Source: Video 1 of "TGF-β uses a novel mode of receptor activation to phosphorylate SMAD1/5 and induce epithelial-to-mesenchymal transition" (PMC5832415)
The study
The authors ask how the growth factor TGF-β signals through its cell-surface receptors to SMAD proteins in cultured human and mouse cells, and what that signalling does. One tool is a fluorescent biosensor for the type I receptor ACVR1.

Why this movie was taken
It is the media-only control of a set of three; the other two movies add TGF-β, or TGF-β with the receptor inhibitor SB-431542. The cells are MDCKII, a polarized epithelial line, kept as a pool stably expressing ACVR1-IPF: ACVR1 fused to a circularly permuted YFP and FKBP1A. The sensor is designed to be dim when FKBP1A is bound to the receptor and brighter when the receptor is activated and FKBP1A is released. Single greyscale panel of sensor fluorescence, live confocal at 37°C; z-stacks every 15 min, probably shown as maximum projections. Imaged for 1 h, then media alone added and imaged for a further 2.5 h; the label MEDIA presumably marks the period after addition. No printed clock or scale bar.

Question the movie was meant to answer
How does the sensor's fluorescence behave over time, before and after adding media alone?

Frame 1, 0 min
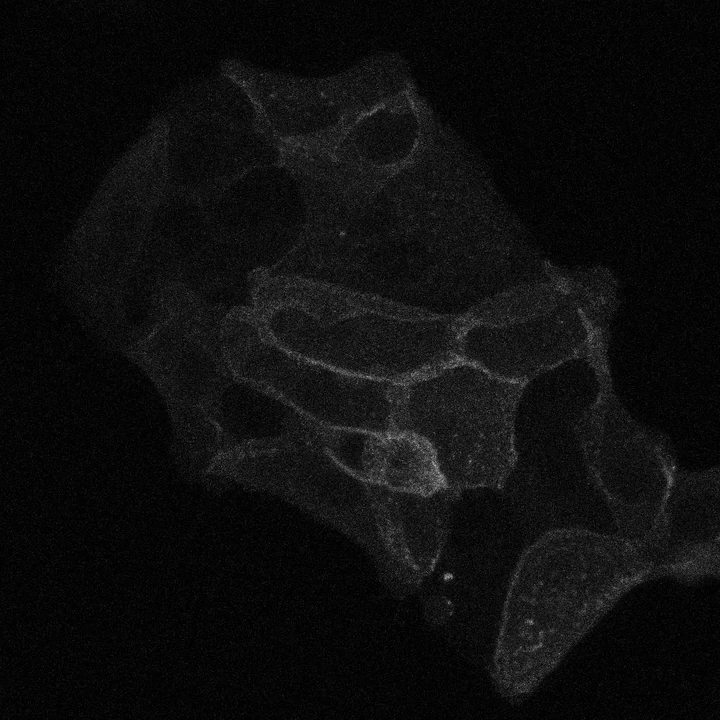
These MDCKII cells form a small epithelial island, joined by lateral contacts inside and free at its margins. Each carries ACVR1, a type I receptor kinase that works in complexes with type II receptors. At rest, FKBP1A binds the receptor's GS domain and holds the kinase inactive. In the classical scheme, ligand assembles the complex and the type II kinase phosphorylates the type I receptor; with TGF-β, other work finds that a second type I receptor, TGFBR1, phosphorylates and activates ACVR1 [PMC8280795]. ACVR1 can then phosphorylate SMAD1/5. The sensor is built to report FKBP1A's departure as brighter circularly permuted YFP. Adding media alone tests whether handling, fresh medium or time can change the signal without added TGF-β.

Before addition, sensor fluorescence is low and strongest along cell–cell borders, as expected for a membrane receptor, although two abutting membranes and their height in a projection also strengthen these lines. Fainter signal fills the cell bodies, with scattered puncta that are probably receptor in endosomes or the secretory pathway. Neighbours differ widely, probably because a pool expresses unequal amounts of sensor; the brightest, a small compact cell within the island, may also simply be thicker. The dimness fits receptors largely bound by FKBP1A, but one frame cannot separate low activation from low expression, so each cell's later change is what matters.

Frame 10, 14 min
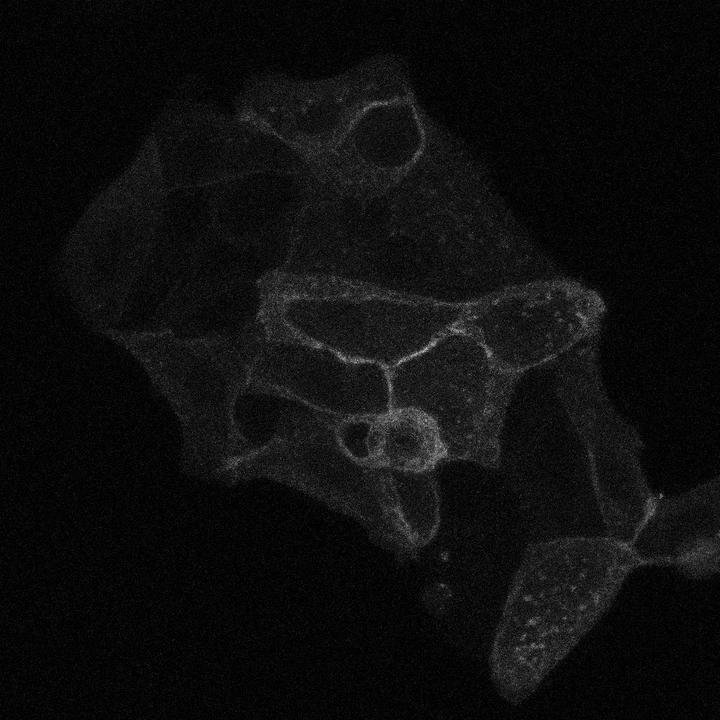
The island is contracting and remodelling its contacts, still before any medium is added: its footprint shrinks by about 6% while its summed sensor signal stays within 2%. The lateral borders between the central cells have drawn from broad, blurred bands into thin, brighter lines meeting at a sharp vertex, while the marginal cell beside them has become a rounder oval. Actomyosin tension on the junctions probably straightens these borders and stands the membranes more upright, though settling focus could sharpen them too. Either would stack the same ACVR1 sensor into a narrower line, and the unchanged total argues that the local brightening needs no loss of FKBP1A.

Puncta are now clear in that marginal cell and more numerous in the separate-looking cell at the island's lower edge. They are probably endosomes or secretory vesicles carrying the sensor, but a shift in focus could also reveal them, and 15 min is too long to follow single vesicles.

Cell bodies remain dim and the ranking of bright and faint cells is largely kept, so there is no island-wide activation. This movement sets the baseline variation against which later changes must be judged.

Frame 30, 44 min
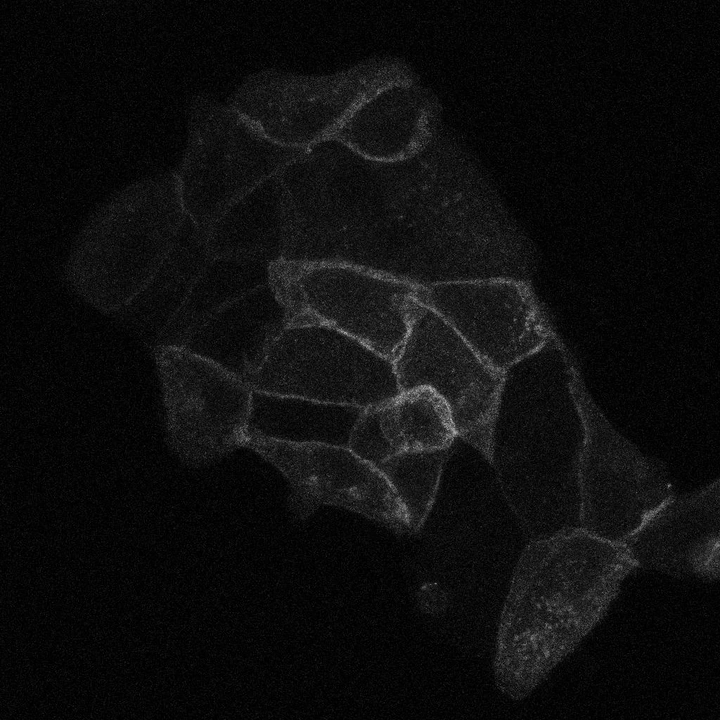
The island keeps contracting and rearranging its contacts before any medium is added, with no general rise in ACVR1 sensor signal: its footprint loses roughly another 5% since 14 min while the total signal is unchanged. The oval marginal cell has become an angular polygon, and its border with the central cell has lengthened and straightened, probably as adhesion and actomyosin tension reset the balance between neighbours. Meanwhile the adjoining central border has shortened and blurred again. Borders changing in opposite directions fit membrane tilt and crowding better than widespread FKBP1A release.

Beside the brightest compact cell, the small dark rounded space has given way to a broader, faintly filled area, as that cell becomes more angular and its signal concentrates along one side. The elongated dark areas bounded by sensor-bearing membranes are probably cells expressing little sensor, though gaps remain possible.

Puncta now cluster at the marginal cell's outer edge, perhaps through polarized endosomal traffic. Cell bodies stay dim, so resting cells can produce sizeable local signal changes without added ligand.

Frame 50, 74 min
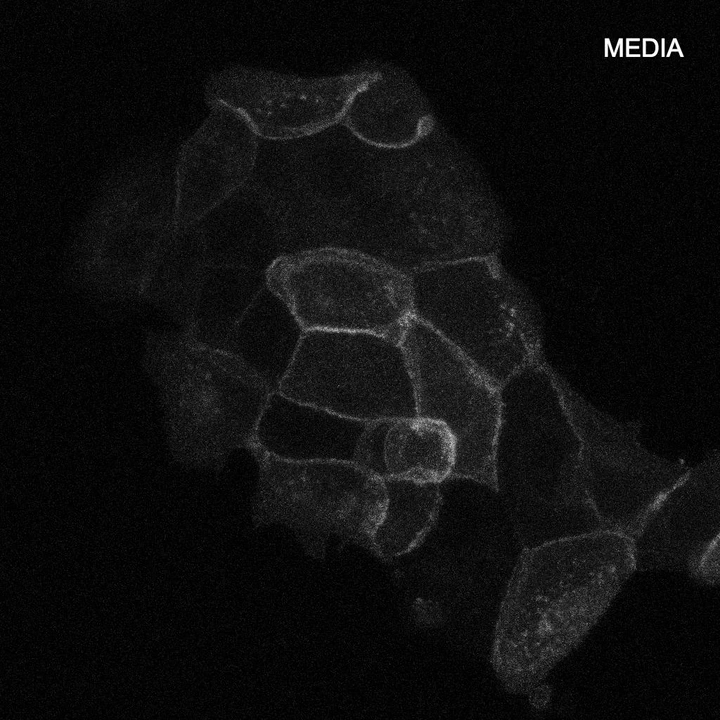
ACVR1 shows no strong activation after the addition, but in this first frame labelled MEDIA the island's summed sensor signal is about 7% above its 59 min level. Bright and faint cells largely keep their ranking. The earlier contraction also reverses: the footprint spreads by 3–4%, and the lower marginal cells broaden outward with a ragged edge, probably protrusive activity. Handling, refocusing or spreading could produce so small a step as readily as FKBP1A release. Exposure is at most about 15 min, so a slower response remains possible.

The strongest border change began earlier. By 59 min the contact beneath the upper central cell had already straightened and brightened, so medium cannot have caused it. That cell's body now looks slightly brighter and its upper border splits into two contours, probably a tilted lateral wall or doming. Borders at the island's left margin have meanwhile faded, through flattening or a focus shift.

The compact cell rounded, then squared off, and a dark crescent has reopened beside it, so the faint filling there at 44 min was transient. The elongated dark areas keep coherent, cell-like outlines, favouring low-expressing cells over gaps.

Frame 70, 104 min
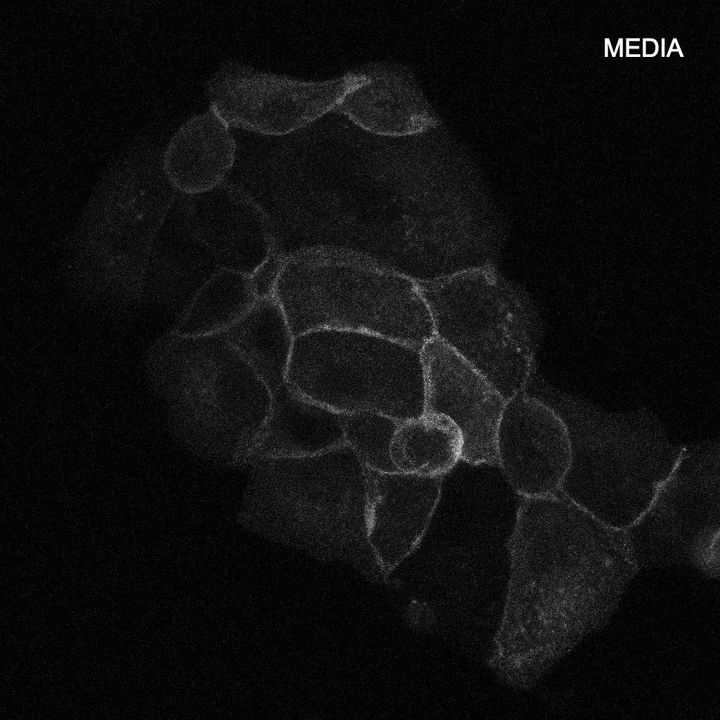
ACVR1 sensor signal creeps up slowly, by about 13% across the island since the last frame before addition, while individual cells keep changing shape. A cell near the upper-left margin and the elongated dark cell on the right side both contract from polygons to smooth ovals, step by step over 30 min. Mitotic rounding, in which cortical tension and osmotic swelling round a dividing cell, is probable, but without a chromatin marker local contraction remains possible. The right-hand cell's body about doubles in brightness as it rounds, probably because it thickens, and confirms that this dark area was a cell, not a gap.

The upper central cell's doubled contour resolves into a fainter upper edge and a single, longer junction with the marginal cell by 104 min, while its body keeps about the same brightness; this supports a tilted wall that then stood upright. The cell to the right of the two central cells narrows and brightens, as thickening would predict. The lower marginal cell spreads, smooths its ragged edge and dims, probably as it thins. Left-margin borders reappear, so their fading was reversible. The compact cell becomes a ring beside a wider, membrane-bounded space, perhaps a neighbour wrapping around it.

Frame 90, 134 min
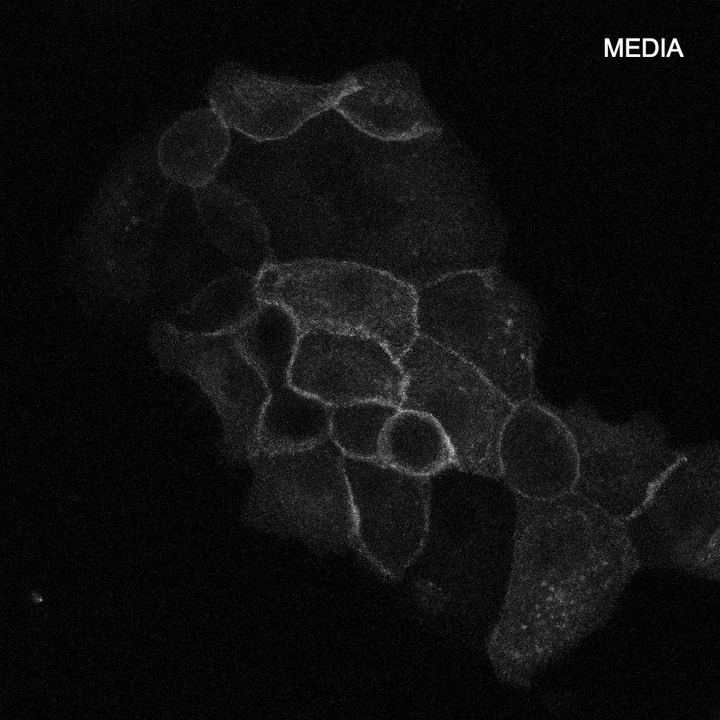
ACVR1 sensor changes little across the island in this half hour, its total rising only about 1%; neighbours instead trade area and signal in opposite directions. The cell to the right of the two central cells spreads toward them and its body dims. The lower central cell narrows by about 30% and its body brightens by about half, while its summed signal stays nearly constant. That balance is what concentrating a fixed amount of sensor in a narrower, probably taller cell would give, and it needs no FKBP1A release. The upper central cell also brightens as its lower border blurs, perhaps as that wall tilts. A short contact between the upper central cell and the spreading cell lengthens at their shared vertex, probably junctional tension remodelling the packing.

The lower-left marginal cell retracts to a concave edge, mostly in the last 15 min, probably as adhesions release. Puncta become clearer in the lower-right cell, probably endosomes, though focus may contribute.

Both rounded cells stay oval without a visible cleavage furrow, so mitosis remains unproven. The compact cell resolves into a smooth, dark-centred ring beside a separately bounded neighbour, making wrapping less likely; a lumen or vacuole could also look like this.

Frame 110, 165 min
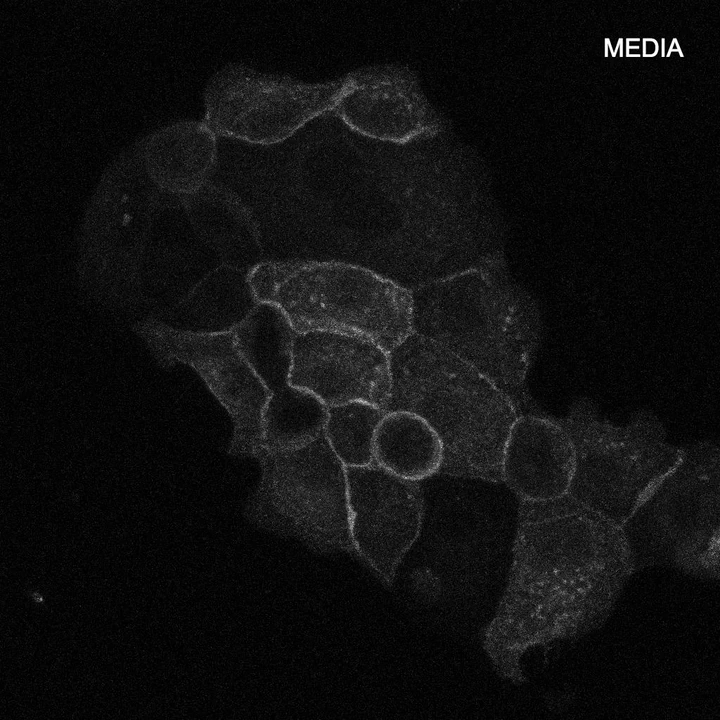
ACVR1 shows no abrupt activation up to about 105 min after media alone, but the slow upward drift continues: summed sensor signal is now about 17% above its level just before addition, with sensor-bearing membrane also being redistributed. The compact cell loses its bright pointed corner in the last 15 min and becomes a more even ring, consistent with tension rounding it or a lumen swelling. Losing that crescent suggests its extra signal came from stacked membrane, not a lasting release of FKBP1A.

The rounded right-hand cell turns smaller and more angular by 150 min, then oval again by 165 min, without dividing. That reversal makes my mitotic rounding suggestion less likely and favours fluctuating cortical or junctional tension.

Puncta appear near the lower central cell's right border by 150 min, then become clear in the upper central cell and several marginal cells. They are probably endosomes or secretory vesicles, though blurring of the upper-left rounded cell means focus may contribute. Meanwhile the lower-left marginal cell becomes more concave, and the lower-right cell's tip gains a notch, probably from local retraction between remaining adhesions.

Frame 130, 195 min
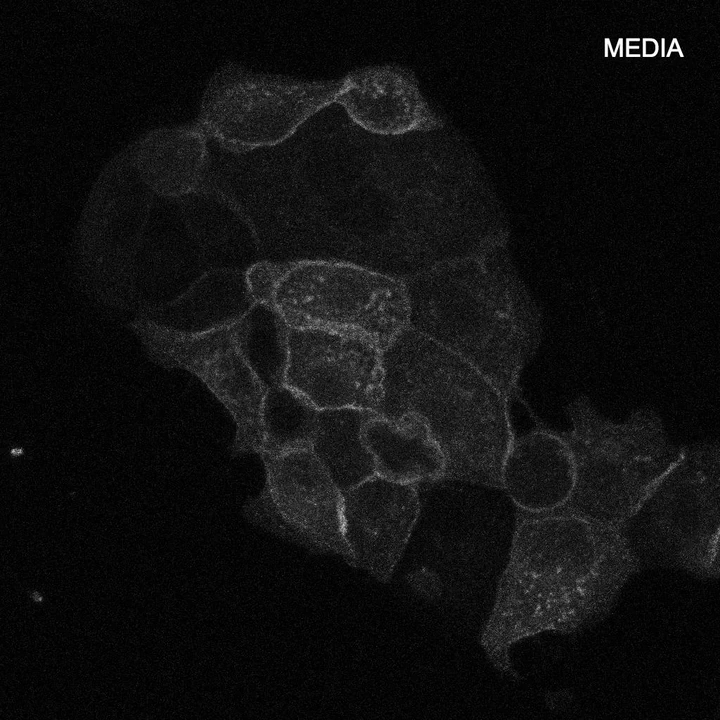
ACVR1 sensor keeps drifting upward, to about 19% above its level before addition by 135 min after media alone, but the strongest changes are mechanical. The compact cell stays a smooth ring through 180 min, then by 195 min it elongates, indents and pushes out rounded lobes. That fits a mitotic cell leaving metaphase, when polar blebbing accompanies elongation. Apoptotic blebbing or a collapsing lumen remains possible, as there is no chromatin marker and no two separate daughters. The sudden change makes steady lumen swelling, which I suggested earlier, less likely.

The rounded right-hand cell becomes almost circular again while a space opens beside its upper contact, spanned by a thin strand. Rounding tension is probably peeling that contact apart, so mitosis cannot be dismissed.

In the upper central cell, puncta become brighter, more numerous and partly elongated, and small loops line the lower central cell's right border, probably endosomes or folded membrane. The contact between the two lower marginal cells concentrates into a short bright segment as its upper part fades, favouring local membrane stacking over FKBP1A release.

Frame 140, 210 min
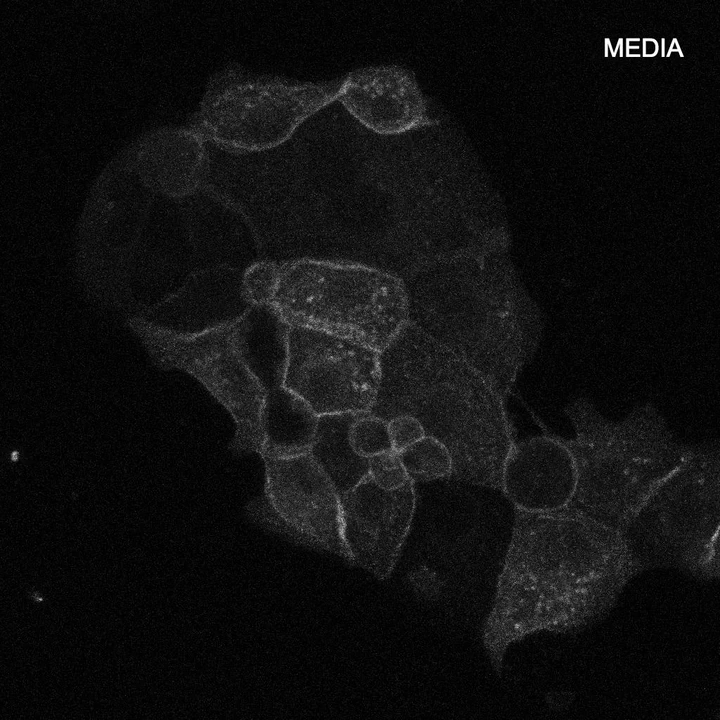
The compact cell partitions into four rounded, membrane-bounded bodies meeting at a common point, within 15 min of its lobed shape at 195 min. They are unequal, the largest covering nearly twice the area of the smallest, but if roughly spherical they would together hold most of the parent's volume. That suggests a multipolar mitosis cleaving along several planes. The preceding long rounded phase would fit, since multipolar mitoses have a prolonged metaphase in other cells [PMC2289843]. Apoptotic fragmentation, perhaps after failed mitosis, remains possible without a chromatin marker, and the unequal sizes keep it open. Either way, my reading of ordinary anaphase with polar blebbing now looks too simple, and a collapsing lumen is unlikely. The sensor outlines the new surfaces without flaring, so even this upheaval gives no clear sign of FKBP1A release.

The rounded right-hand cell stays circular and undivided, with the strand still spanning the space above it. Loops along the lower central cell's right border give way to a straighter junction and a bright punctate cluster, probably endosomes.

About 150 min after media alone, ACVR1 sensor has climbed gradually to about 21% above its level before addition, a modest rise without a sudden switch. Traffic, thickness, new receptor, focus or low basal activation could contribute.

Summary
ACVR1 is a type I receptor kinase that FKBP1A holds inactive; the sensor should brighten when FKBP1A leaves the activated receptor. In this MDCKII island the sensor mainly outlined cell borders, with dimmer cell bodies and unequal expression between cells. From 0 to 59 min, before addition, the footprint contracted by about 11% and borders sharpened and shifted, but summed signal stayed flat, so membrane redistribution alone can brighten borders. From 74 min, after media alone, the island spread slightly and its signal began a slow climb, while cells kept exchanging shape and area. Two cells had rounded by 104 min and were still undivided at 210 min. The lower-left margin retracted by 134 min, and puncta became prominent in the central cells from about 150–165 min, probably as receptor trafficked through endosomes or secretory vesicles. The compact bright cell became an even ring by 165 min, lobed at 195 min and partitioned into four bodies by 210 min.

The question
Sensor fluorescence is flat before addition (within about 3%), then rises gradually and modestly after media alone: about 7% at 74 min, 13% at 104 min, 17% at 165 min and 21% at 210 min, relative to 59 min. Most regions share it, though the large dim cell does not. There is no abrupt response. Measured the same way, the companion island given TGF-β rose by nearly 50% from 59 to 210 min. The TGF-β plus SB-431542 field rose by about 30%, but cells moved in at its edge. The movie therefore gives a baseline drift, to be subtracted before a rise is credited to ligand. The two central cells brighten most clearly; the lower one roughly doubles in body brightness as its area falls by about a third, with nearly constant summed signal, so concentration explains most of its change. The cause of the island-wide drift is unresolved: sensor synthesis, focus, thickness, fresh medium or weak basal activation could each contribute. These are single islands, so replicates and a reference fluorophore are needed.

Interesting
1. The compact cell becomes four unequal bodies between 195 and 210 min. A rounded cell in the TGF-β plus SB-431542 movie also stays round for over 2.5 h, then breaks into several bodies, so the event is not special to media alone. This could be multipolar mitosis, or apoptotic fragmentation after mitotic arrest; I am confident of the partition but unsure of its cause. Chromatin and tubulin markers, a caspase reporter, 2–3 min imaging and a less-illuminated control would separate them.

2. Puncta accumulate in the upper and lower central cells, most clearly from about 150 min. Receptor endocytosis may increase, perhaps through fresh medium or repeated illumination. The increase is fairly clear, its cause uncertain. Rab5, Rab7 and Golgi markers, an endocytosis inhibitor, and unfed or less-illuminated controls would test this.

3. The right-hand cell rounds by 104 min, turns angular at 150 min, and is circular again at 195–210 min as a strand spans the gap beside it. This could be fluctuating cortical tension or prolonged mitotic arrest. I am confident of the shape changes, not the mechanism. Chromatin, myosin and E-cadherin reporters, with brief myosin inhibition, would distinguish them.

